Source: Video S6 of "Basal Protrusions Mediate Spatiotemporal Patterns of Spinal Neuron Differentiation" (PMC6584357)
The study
The authors label scattered single cells in the spinal cord of living, anaesthetised zebrafish embryos and film their shape as they become neurons. They also map where and when neurons differentiate, and model Delta-Notch signalling between cells.

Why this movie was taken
It shows one differentiating neuron in a lamc1 (sleepy, sa379) mutant, which has no detectable Laminin at the basal surface of the neuroepithelium. It is to be compared with wild-type neurons filmed in the same way. The cell carries a membrane label (membrane-GFP, mosaic after mRNA injection), shown in grey; it reports cell outline only. Single panel, dorsal view, maximum projection of a confocal stack; basal is to the top, so apical is to the bottom. Scale bar 10 µm. A clock in minutes reads 615 min in the last frame; the first frame shows no clock. If it starts at 0, frames are about 15 min apart (inferred).

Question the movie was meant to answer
How does the shape of a spinal cell, at its basal and apical ends, change over time as it becomes a neuron when Laminin is missing?

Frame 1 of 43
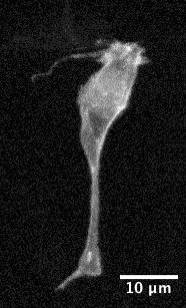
A neuroepithelial cell, committed or nearly committed to becoming a neuron, still spans its epithelium from basal to apical surface. Spinal progenitors normally stay attached at both ends: the apical endfoot is held by cadherin-based junctions at the midline, while the basal end contacts a Laminin-rich basement membrane, partly through integrins and dystroglycan. In wild-type zebrafish, a newborn spinal neuron keeps its apical attachment while it sends two microtubule-based arms along the basal surface, one forward and one backward. They average about 43 µm, last about 6.8 h and carry Delta to distant cells; arms and apical attachment are withdrawn before an axon forms (PMC7550624). Without Laminin, the mutant tests whether the basal end needs this substrate to extend, stabilise or orient such arms.

The cell body already sits basally, joined to the apical surface by a thin process, as expected of a cell entering differentiation. Its basal end is ruffled and actively protrusive, with one thin arm of about 13 µm on one side and only a short spike on the other, so Laminin is not strictly required to start a protrusion. The apical foot remains expanded, suggesting attachment, and bears its own side process of about 5 µm. Membrane-GFP shows outline only, so fate, Delta and junctions are inferred.

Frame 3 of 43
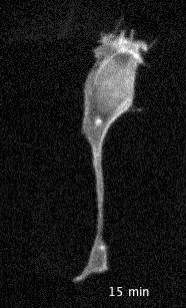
The neuron has lost its one long basal arm within 15 min and now carries a crown of short spikes at the same end. Withdrawing about 13 µm in that time needs at least 0.9 µm/min, which suggests an arm that was poorly held or stabilised. Wild-type basal arms contain microtubules and last for hours (PMC7550624); this arm may have lacked them, but membrane-GFP cannot show it. Without Laminin, integrin-type adhesions probably cannot anchor or steer the arm, while actin assembly at the basal cortex presumably continues; the spikes, a few µm long, point basally as well as sideways. One lost arm cannot prove this, since wild-type arms also retract in time, and the arm could have broken off or left the imaged volume.

The apical foot stays expanded, so the cell probably remains attached, though its side process has shortened to roughly 3–4 µm and the connecting stalk has thinned. Bright membrane puncta in the soma and apical foot may be endosomes or Golgi; membrane-GFP cannot tell which.

The clock starts at the second frame, which repeats the first image.

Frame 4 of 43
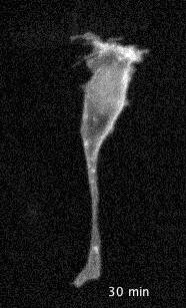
The neuron keeps remodelling its basal end, and its protrusions now lie mainly sideways. Within 15 min the crown of basally pointing spikes has become a flatter, membrane-rich cap, with a thin process of roughly 4–5 µm on one side, a finer filament below it and a blunt, shorter projection on the other. The cell can therefore still produce roughly opposed lateral protrusions without Laminin, which weakens my earlier suggestion that it cannot steer them. Residual matrix, neighbouring cells or simple confinement at the basal surface could guide them; whether they can lengthen and persist is still open. The bright cap probably reflects folded, overlapping membrane where actin-driven protrusion is concentrated, since the small spike on the flank of the soma has shrunk to a stub.

The apical foot persists on its stalk, so detachment has not visibly begun. The large punctum in the soma is gone and smaller ones lie near the top of the stalk, perhaps moving vesicles, though they cannot be tracked at this interval.

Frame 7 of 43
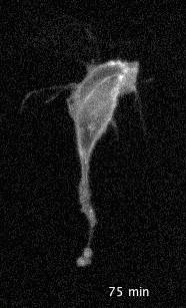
The neuron now changes abruptly at both ends, after half an hour of remodelling with its apical foot intact. Up to 60 min the basal cap separates into two broad, sheet-like lobes, on opposite sides, with fine spikes. By 75 min these lobes have collapsed into a smoother dome that sits about 3 µm further from the basal surface, with a small flap left on one side. Hair-thin processes run from its flanks, about 12 µm on one side and 9 µm on the other, curving apically, and a fainter one points basally toward the surface the dome has left. Weak anchorage without Laminin could explain the pullback. The threads may be new filopodia or retraction fibres; one frame cannot separate these.

Apically, a short web appears on the stalk at 60 min; then the stalk becomes lumpy, pinches to a thread, and the foot rounds into two beads, its end about 2–3 µm more basal than at 60 min. Probably the cell is losing its junctional hold, by actomyosin constriction or simple release. The thread still joins the beads, so abscission is not shown. The ends approach each other, so drift alone cannot explain this, though tilt might contribute.

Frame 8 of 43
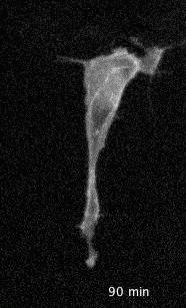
The neuron rebuilds its basal end within 15 min, so the collapse at 75 min was a reversible fluctuation, not a lasting loss of anchorage. The dome flattens and its edge returns about 2 µm basally. On one side a sheet-like lobe moves roughly 5 µm outward and is now joined to the soma by a narrower neck, with fine filaments at its rim, one running sideways to the edge of view. This resembles a small lamella, probably driven by branched actin and held by transient adhesions to neighbouring cells or remaining matrix. On the other side the long curved threads are gone and a straight process of about 5 µm leaves the basal corner; it could be new or a reoriented thread. Without Laminin the cell thus still forms opposed lateral protrusions, here unequal ones.

Apically, withdrawal pauses: the tip barely moves, its two beads have become one irregular knob, and a shorter thread still links it to the swollen stalk. Abscission has not occurred; membrane or cytoplasm may have moved down the stalk.

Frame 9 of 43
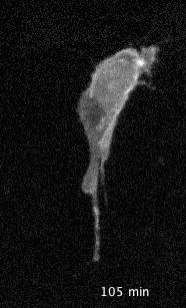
The neuron is pulling its bulk out of the apical process while the tip stays almost in place. Over 15 min the swollen part of the stalk withdraws roughly 7–8 µm toward the soma and ends in a blunt bulge, leaving a thread about 12 µm long. The small knob at its end shrinks but shifts basally by only about 1 µm. A tip that holds while the stalk empties suggests some remaining tether, so my suggestion that the foot was losing its hold at 75 min may have been too strong. Cortical contraction probably drives cytoplasm basally. A second, fainter strand beside the stalk could be a retraction fibre or a new filopodium.

Basally, the cell loses its corner and straight process on one side and rounds into a smooth shoulder. The opposite lobe persists but is smaller and ragged, with fine filaments beneath it and a membrane-rich spot at its neck. Protrusion is thus one-sided for now; without Laminin neither arm has yet stabilised, although one cell cannot establish the cause.

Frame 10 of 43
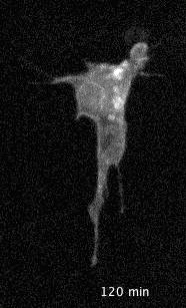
The neuron regrows an arm on the side that had rounded off, so it again has opposed lateral protrusions without Laminin. Within 15 min the smooth shoulder gives way to a tapering process about 4 µm long, with a faint tip extending it to roughly 8 µm. Opposite, the ragged lobe becomes a rounded knob, perhaps a bleb, and a thin filament runs sideways below it. The dome flattens into a ruffled edge about 2–3 µm farther apically, while the flanks become concave between the protrusions. This suggests a contractile cortex pulled between transient holds, possibly on neighbouring cells.

Apically, the bulge shifts about 5 µm back down the stalk and shrinks, while the tip barely moves. Withdrawal is therefore not steady, and the bulk retreat I described at 105 min was at least partly reversible; the tip probably remains tethered. The second strand persists. Several bright puncta now line one side of a faint, probably nuclear outline, and may be Golgi or endosomes carrying membrane between protrusions.

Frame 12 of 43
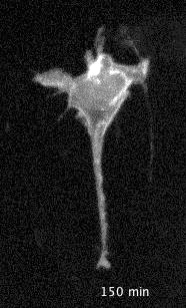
The neuron has drawn the bulge out of its apical process, completing the bulk retreat that had stalled at 120 min. By 135 min the soma is broad, the second strand is gone and a slim, even stalk remains, consistent with cortical contraction driving cytoplasm basally. The apical tip then moves on its own: it pulls back about 4 µm with a hooked end, and by 150 min has re-extended by a similar distance into a small forked foot. Such a reversal, beyond the soma's small shift, weakens my idea of a fixed tether; the tip may now be free and exploratory, although curling in depth could contribute.

Basally, several spikes and a long curved filament at 135 min give way to one thicker process, about 5 µm, with a membrane-rich patch at its base. Opposed arms persist, one broadening into a paddle, the other trailing an apically directed thread of roughly 18 µm. Without Laminin, this cell thus makes long protrusions, but their shapes and directions keep changing.

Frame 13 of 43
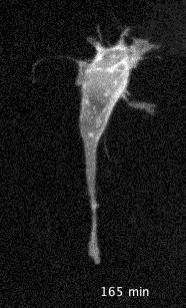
The neuron loses one of its opposed arms and narrows, as if lateral tension had relaxed. Within 15 min the paddle, about 7 µm long, collapses to a ragged stub, leaving a curved thread whose far end lies close to where the paddle's tip had been. It is therefore probably a retraction fibre, still held at its end, perhaps on a neighbouring cell. Without Laminin, local grip may thus exist even though the arm does not persist.

The opposite lobe tilts basally and loses its long apical thread, while a process of about 6 µm leaves the flank farther apically, either new or repositioned. The thick basal process and membrane-rich patch give way to several spikes as the basal edge returns about 2 µm basally, so the soma lengthens mainly at that end.

The soma's taper extends only about 1 µm apically, so the bulk retreat from the stalk largely stands. The apical fork becomes a club, its end about 1 µm more basal, with a small swelling along the stalk; a little cytoplasm may be moving back into it. Detachment remains unproven.

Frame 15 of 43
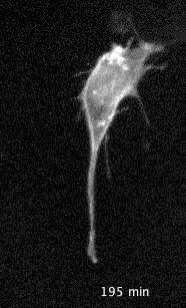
The neuron shifts its basal activity to one side, so its opposed arms give way to a lopsided basal end. By 180 min the curved retraction fibre has gone, the basal edge has broadened into bright membrane folds, and the flank process opposite has been replaced by two thin threads curving apically beside the soma's taper. By 195 min one flank is a smooth shoulder with filaments only a few µm long, while the opposite lobe has widened into the soma, which bulges toward it. That side bears several fine processes, including an apically curving thread of about 5 µm, perhaps longer if a faint spot beyond it is its tip, and another of about 8 µm beside the stalk. Actin assembly and temporary grip probably favour this side, but without Laminin it is unclear whether this bias will last. The compact bright patch at the basal edge could be folded membrane or clustered vesicles. A faint patch beyond it may be a protrusion tip or another cell.

Apically, the stalk slims and its swelling moves about 2 µm basally before vanishing, so net cytoplasmic return into the stalk, suggested at 165 min, now looks unlikely. The small hooked tip scarcely moves, so it may still be held.

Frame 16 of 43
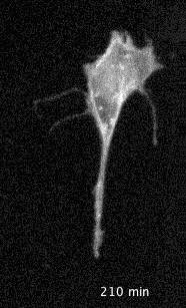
The neuron reverses its one-sided bias within 15 min and again extends processes from both flanks. The smooth shoulder becomes an angular corner, and two curved filaments of roughly 8 and 12 µm now leave the flank farther apically, where only short ones were visible before. Opposite, the apically curving thread lengthens from about 5 to 10 µm, or is replaced by a longer one, while the thread beside the stalk has gone and the lobe's sideways processes shrink to points. Extension is therefore intact without Laminin, but these filaments leave the soma flanks and bend apically rather than running along the basal surface, perhaps following neighbouring cells.

The basal edge advances about 2 µm into several blunt spikes as the compact bright patch disperses. Unfolding of piled-up membrane is a likely explanation, though vesicles could also have scattered.

Apically, the soma's taper and the tip both shift about 1 µm basally, so the stalk keeps its length and gives no evidence that the tip is being held. Small bulges reappear along the lower stalk, so its smoothing at 195 min was temporary.

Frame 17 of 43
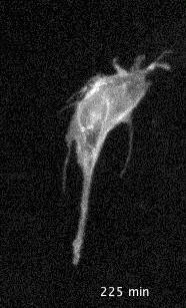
The neuron's soma slides back toward its apical end, probably because its basal grip slipped. Within 15 min the basal edge moves about 4–6 µm and the soma's taper about 6 µm apically, while the tip moves only about 1 µm that way, so the stalk shortens by roughly 5 µm. The cell also shifts sideways, perhaps by tissue drift, but drift cannot explain this shortening. Tension along a tip that is still held would produce it, although tilt in depth may add.

The soma now slants, and its leading corner extends a forked process of about 6–7 µm, with two stubbier ones beside it. Extension thus continues without Laminin even as the cell body retreats. On the opposite flank, the two long sideways filaments give way to a fan of shorter ones and one apically directed thread of about 9 µm. The curved thread on the other side keeps its length of about 10 µm, but its end moves apically with the soma, so it is probably not anchored. An oval outline, likely the nucleus, appears with bright puncta, possibly Golgi, at its apical side.

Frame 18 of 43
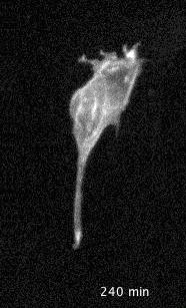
The neuron withdraws almost all its long filaments at once and gathers its activity at the basal end. Within 15 min the apically directed thread of about 9 µm disappears from one flank together with the fan of shorter filaments, and the curved one opposite shrinks from about 10 to 3 µm. The forked leading process collapses into a compact, membrane-rich knob with short spikes, probably its folded membrane. At the other basal corner a process of about 3–4 µm now points sideways with a widened end; it may be new or reoriented. Opposed protrusions thus return in short form, so without Laminin this cell still starts them but has not kept them.

The basal edge, the soma's taper and the apical tip all shift about 2–3 µm basally, and the stalk keeps its length. That fits tissue drift or movement of a released cell, so the tension from a held tip that I proposed at 225 min is now less certain. The oval outline gives way to bright streaks, leaving the nucleus's position unclear.

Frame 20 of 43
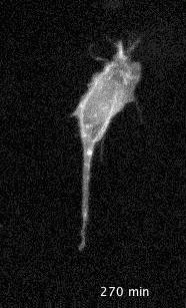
The neuron briefly makes opposed, straight basal arms, then loses them. By 255 min the membrane-rich knob has dispersed and thin filaments of roughly 9 and 6 µm run sideways from the basal corners. This corrects my suggestion at 210 min that filaments fail to follow the basal surface without Laminin: here they do, but by 270 min they have given way to a stout basal spike of about 4 µm, a curled filament and a blunt lobe. Extension and lateral orientation thus seem possible, while persistence fails, perhaps from weak adhesion; wild-type arms last about 6.8 h (PMC7550624). A basal thread that looks separate from the cell at 255 min may have a neck too thin to detect, or be shed.

Apically, the soma's taper retreats about 1–2 µm basally after 255 min while the tip holds its level. The swelling near the tip moves about 4 µm up the stalk and leaves the last 5 µm as a thin, hooked thread, so membrane and cytoplasm are probably draining basally from a tip that offers some resistance. A bright punctum at the stalk's neck moves with the taper and may be clustered vesicles.

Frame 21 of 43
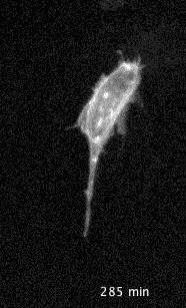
The neuron collapses its basal protrusions and shortens its apical process, mainly by withdrawing the tip. Within 15 min the stout basal spike and blunt lobe give way to a narrow, membrane-rich cap with spikes only 1–2 µm long, probably holding their folded membrane. The soma becomes smoother and more cylindrical, consistent with cortical tension outweighing a weak basal grip. Without Laminin, protrusion continues but is displaced: a blunt, faint lobe of about 4–5 µm now points apically from one flank, and a thin filament leaves the apical shoulder opposite. Neither is a stable basal arm.

Apically, the tip loses its hook and withdraws about 2–3 µm basally, while the soma's taper stays put or moves slightly apically and the basal edge shifts about 1 µm apically. The two ends therefore approach each other, which simple drift cannot produce, though tilt could contribute. This weakens the tip resistance I favoured at 270 min; the tip has probably slipped or is free. More puncta appear through the soma and stalk neck, perhaps endosomes carrying retrieved membrane, or Golgi brought into view.

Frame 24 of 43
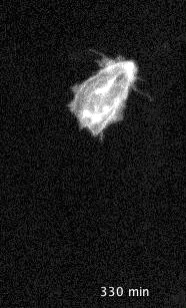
The neuron pulls in its whole apical process and is now a compact cell without an apical attachment. The tip withdraws steadily, about 8 µm by 300 min and a similar distance by 315 min, roughly 0.5 µm/min, while the basal end holds its level. The tip must therefore be free, settling the doubt I left at 285 min. No shed fragment is visible, so retraction accounts for the loss here, although a tiny apical piece could have been cut off earlier, as in chick (PMC5653239). Cortical contraction probably drives this, and Laminin is not needed for it in this cell.

At 315 min the former stalk's place bears two tapering spikes, reduced to short points by 330 min. Large bright patches gather inside the soma, perhaps retrieved membrane and Golgi, though folding could add.

Basally, flank filaments of about 4–5 µm at 315 min give way to thin, roughly opposed ones beside a membrane-rich corner. Whether either persists is open.

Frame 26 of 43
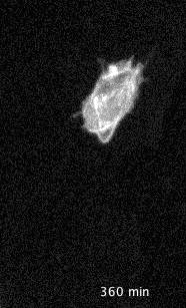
The detached neuron keeps probing from its soma without settling on an arm or axon. The roughly opposed basal filaments at 330 min do not persist: by 345 min a faint membrane web with several filaments, some nearly half a soma length, spreads apically from one flank, and by 360 min these are gone. Activity then favours the basal end, with short spikes around a ruffled cap, plus one small process on the opposite flank. Without Laminin, actin-driven extension thus continues after apical release, while position and direction still change.

The apical end becomes a smooth, blunt tongue, with no sign of the stalk regrowing. Two overlapping outlines now cross inside the soma, probably a lobe or fold over the cell body; a divided pair is possible, but no rounding or cleavage was seen. The large internal patches disperse, and a compact one lies at the basal edge by 360 min. Relocated Golgi or vesicles could supply membrane there, though folded membrane would look similar.

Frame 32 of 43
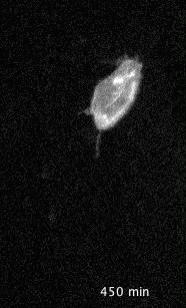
The detached neuron switches from probing all around its soma to repeatedly sending one long process apically, so it now has a temporary polarity. Until 390 min filaments leave several sides, including a long basal one. By 405 min the basal end is nearly smooth and a thick, tapering process of about 10 µm, almost one soma length, points apically. It gives way to thin, looped filaments at 420 min; a slender process of about 13 µm appears at 435 min, and only about a third of that remains at 450 min, when basal ruffles return. This corrects my hint that the stalk would not regrow.

Bright internal clusters line up with the process's base at 405 min, and by 450 min one lies more basally. They may be Golgi, endosomes or folded membrane. In wild-type zebrafish spinal neurons, Golgi and centrosome lie opposite the axon when it starts (PMC9638849), so this alignment does not mark an axon site. The process does not persist. Wild-type spinal neurons also send small transient protrusions in many directions after detaching (PMC9638849), and a control neuron from this study points long threads apically then. This probing may thus be normal; lack of Laminin need not cause it.

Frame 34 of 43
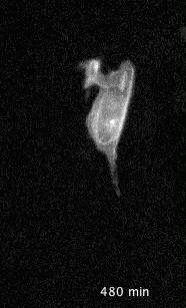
The neuron drops its single-process polarity and becomes bipolar, with a process at each end. By 465 min the thin apical thread is gone and that end is smooth, while one basal flank sends out filaments, the longest about two-thirds of a soma length and pointing basally. By 480 min these give way to a stout sideways arm from the same flank, ending in a broad, membrane-rich foot with fine filaments. This resembles the single dilated protrusion with which wild-type zebrafish spinal neurons start an axon, from the basal and ventral side of the soma (PMC9638849). It probably formed as cytoplasm and branched actin filled a filament, though it could be a new lobe. Without Laminin, the cell can thus still build a substantial arm from its basal side; persistence remains the test.

Apically, a tapering process of about half a soma length has regrown, so this direction seems favoured but not fixed. The soma lengthens apically while its basal edge holds level. An oval outline, probably the nucleus, occupies its apical half beside a compact bright cluster. If that is Golgi, its place opposite the basal arm would match wild-type neurons at axon start (PMC9638849).

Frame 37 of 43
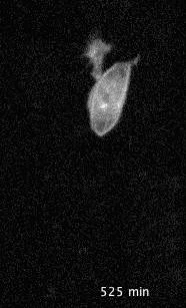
The neuron resolves its bipolar state in favour of the basal side: it withdraws the apical process but keeps the arm with the broad foot. The process thins and shortens by 495 min and is gone by 510 min, briefly leaving a webbed flank before the soma rounds into a smooth ovoid. The arm lasts the full 45 min and swings from sideways to basal, carrying its foot beyond the soma's basal edge, which holds level. This looks like a growth cone on an early axon, probably pulling through actin flow coupled to neighbouring cells or residual matrix. Its persistence says little about the earlier paired arms, because wild-type spinal axons start from the soma after those arms have been withdrawn (PMC9638849). The arm's neck is narrower and the foot fainter by 525 min.

A small spike emerges at the opposite basal corner by 510 min and remains. The compact bright cluster, or another like it, lies near the arm's base at 510 min but mid-soma by 525 min, so its place opposite the arm at 480 min was not lasting; whether it is Golgi is unknown.

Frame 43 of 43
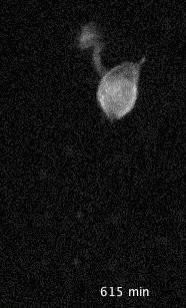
The neuron keeps one arm: the basal process with the broad foot, first seen at 480 min, lasts 135 min to the end of the movie. Its foot spreads filaments at 540 min, swings sideways and drops back toward the soma by 555–570 min, then re-advances; by 615 min it lies farther beyond the basal edge than at 525 min, on a longer, curved neck. This steering and recovery resembles a growth cone on an early axon, though outline alone cannot prove axon identity. The foot fades from about 0.8 to 0.5 of the soma's brightness, so bleaching alone cannot explain it; it thins or grows in depth, as a ventrally turning axon would in this dorsal view.

Apical activity is brief: small spikes and folds appear, then a thread about half a soma length at 600 min, gone by 615 min. The soma shortens from its apical end and rounds. The small spike at the other basal corner shrinks and returns, so my "remains" was too strong; it never becomes a matching long arm.

Without Laminin, this cell detaches apically and probably starts an axon from its basal side, as wild-type neurons do (PMC9638849). Its paired basal arms stay about 13 µm or shorter and last minutes, against about 43 µm and 6.8 h in wild type (PMC7550624). That fits a need for Laminin in arm length, but one cell cannot prove it.

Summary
A wild-type zebrafish spinal neuron moves its cell body basally and, while still attached apically, extends two microtubule-based arms along the basal surface, averaging about 43 µm and lasting about 6.8 h. It withdraws them with its apical attachment and then grows an axon (PMC7550624). This cell, lacking Laminin, begins with a basal soma, an expanded apical foot and one basal arm of about 13 µm, lost within 15 min. Its basal end then cycles through spikes, lobes and filaments, many leaving the flanks or bending apically (210 min). Apically, the foot condenses at 75 min and cytoplasm drains from the stalk by 135 min, with brief reversals. The tip withdraws from about 285 min, and the process is gone by 315–330 min, probably by cortical contraction. The detached cell probes in several directions and sends out transient apical processes (405–435 min) before a sideways arm with a broad foot appears at 480 min. That arm swings basally and persists to 615 min, probably as an early axon, while the soma rounds. Cytoskeleton, adhesion and fate are inferred, because membrane-GFP shows only outline.

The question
Without Laminin, this cell's basal end remains highly protrusive but does not build the wild-type T shape. Opposed protrusions form repeatedly, including straight ones of about 9 and 6 µm along the basal surface at 255 min, but they are short-lived and often unequal or misdirected (frames 1–20; compare 105 and 210 min). In a control neuron from the same study, presumably wild type, one arm reaches about 24 µm and arms hug the basal surface for about 3.5 h until the apical process retracts. The apical end here narrows, empties and fluctuates, then retracts completely by 330 min (frames 7–24). A single basal arm finally persists from 480 to 615 min (frames 34–43), as a probable axon rather than a surviving paired arm. Laminin is therefore not essential here for protrusion, apical withdrawal or probable axon initiation. The comparison fits published shortening of basal arms in Laminin-deficient embryos (PMC7550624). Whether length, orientation or stability fails first needs more mutant cells.

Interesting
First, the apical process empties before its tip leaves: at 105 min the bulk has withdrawn up a thread whose tip scarcely moves. The control neuron's apical process also becomes slender well before it lets go, so emptying need not reflect missing Laminin. Attachment loss and contraction may be separate steps. I am confident of the shape change, less of the cause; imaging N-cadherin, ZO-1 and myosin, with timed myosin inhibition, would test it.

Second, the detached cell grows one long process apically (405–435 min) before keeping a basal one. In retinal ganglion cells, losing Laminin α1 causes a prolonged multipolar phase and misplaced axons (PMC3087191). Here that effect is not evident: the arm starts about 150 min after the cell becomes compact, against about 130 min in the control neuron, and it leaves the basal side as usual (PMC9638849). Spinal neurons may therefore choose their axon site without Laminin. Confidence is low from one cell each; timing and axon position in many mutant and wild-type neurons would test it.

Third, bright internal clusters line up with the apical process's base at 405 min, but bright clusters do not stay beside any one process later. In wild-type spinal neurons, Golgi and centrosome sit opposite the axon when it starts and move to its base hours later (PMC9638849), so a cluster near a process need not predict the axon. Folded membrane could look alike. Confidence is low; Golgi, Rab11 and centrosome markers would decide.

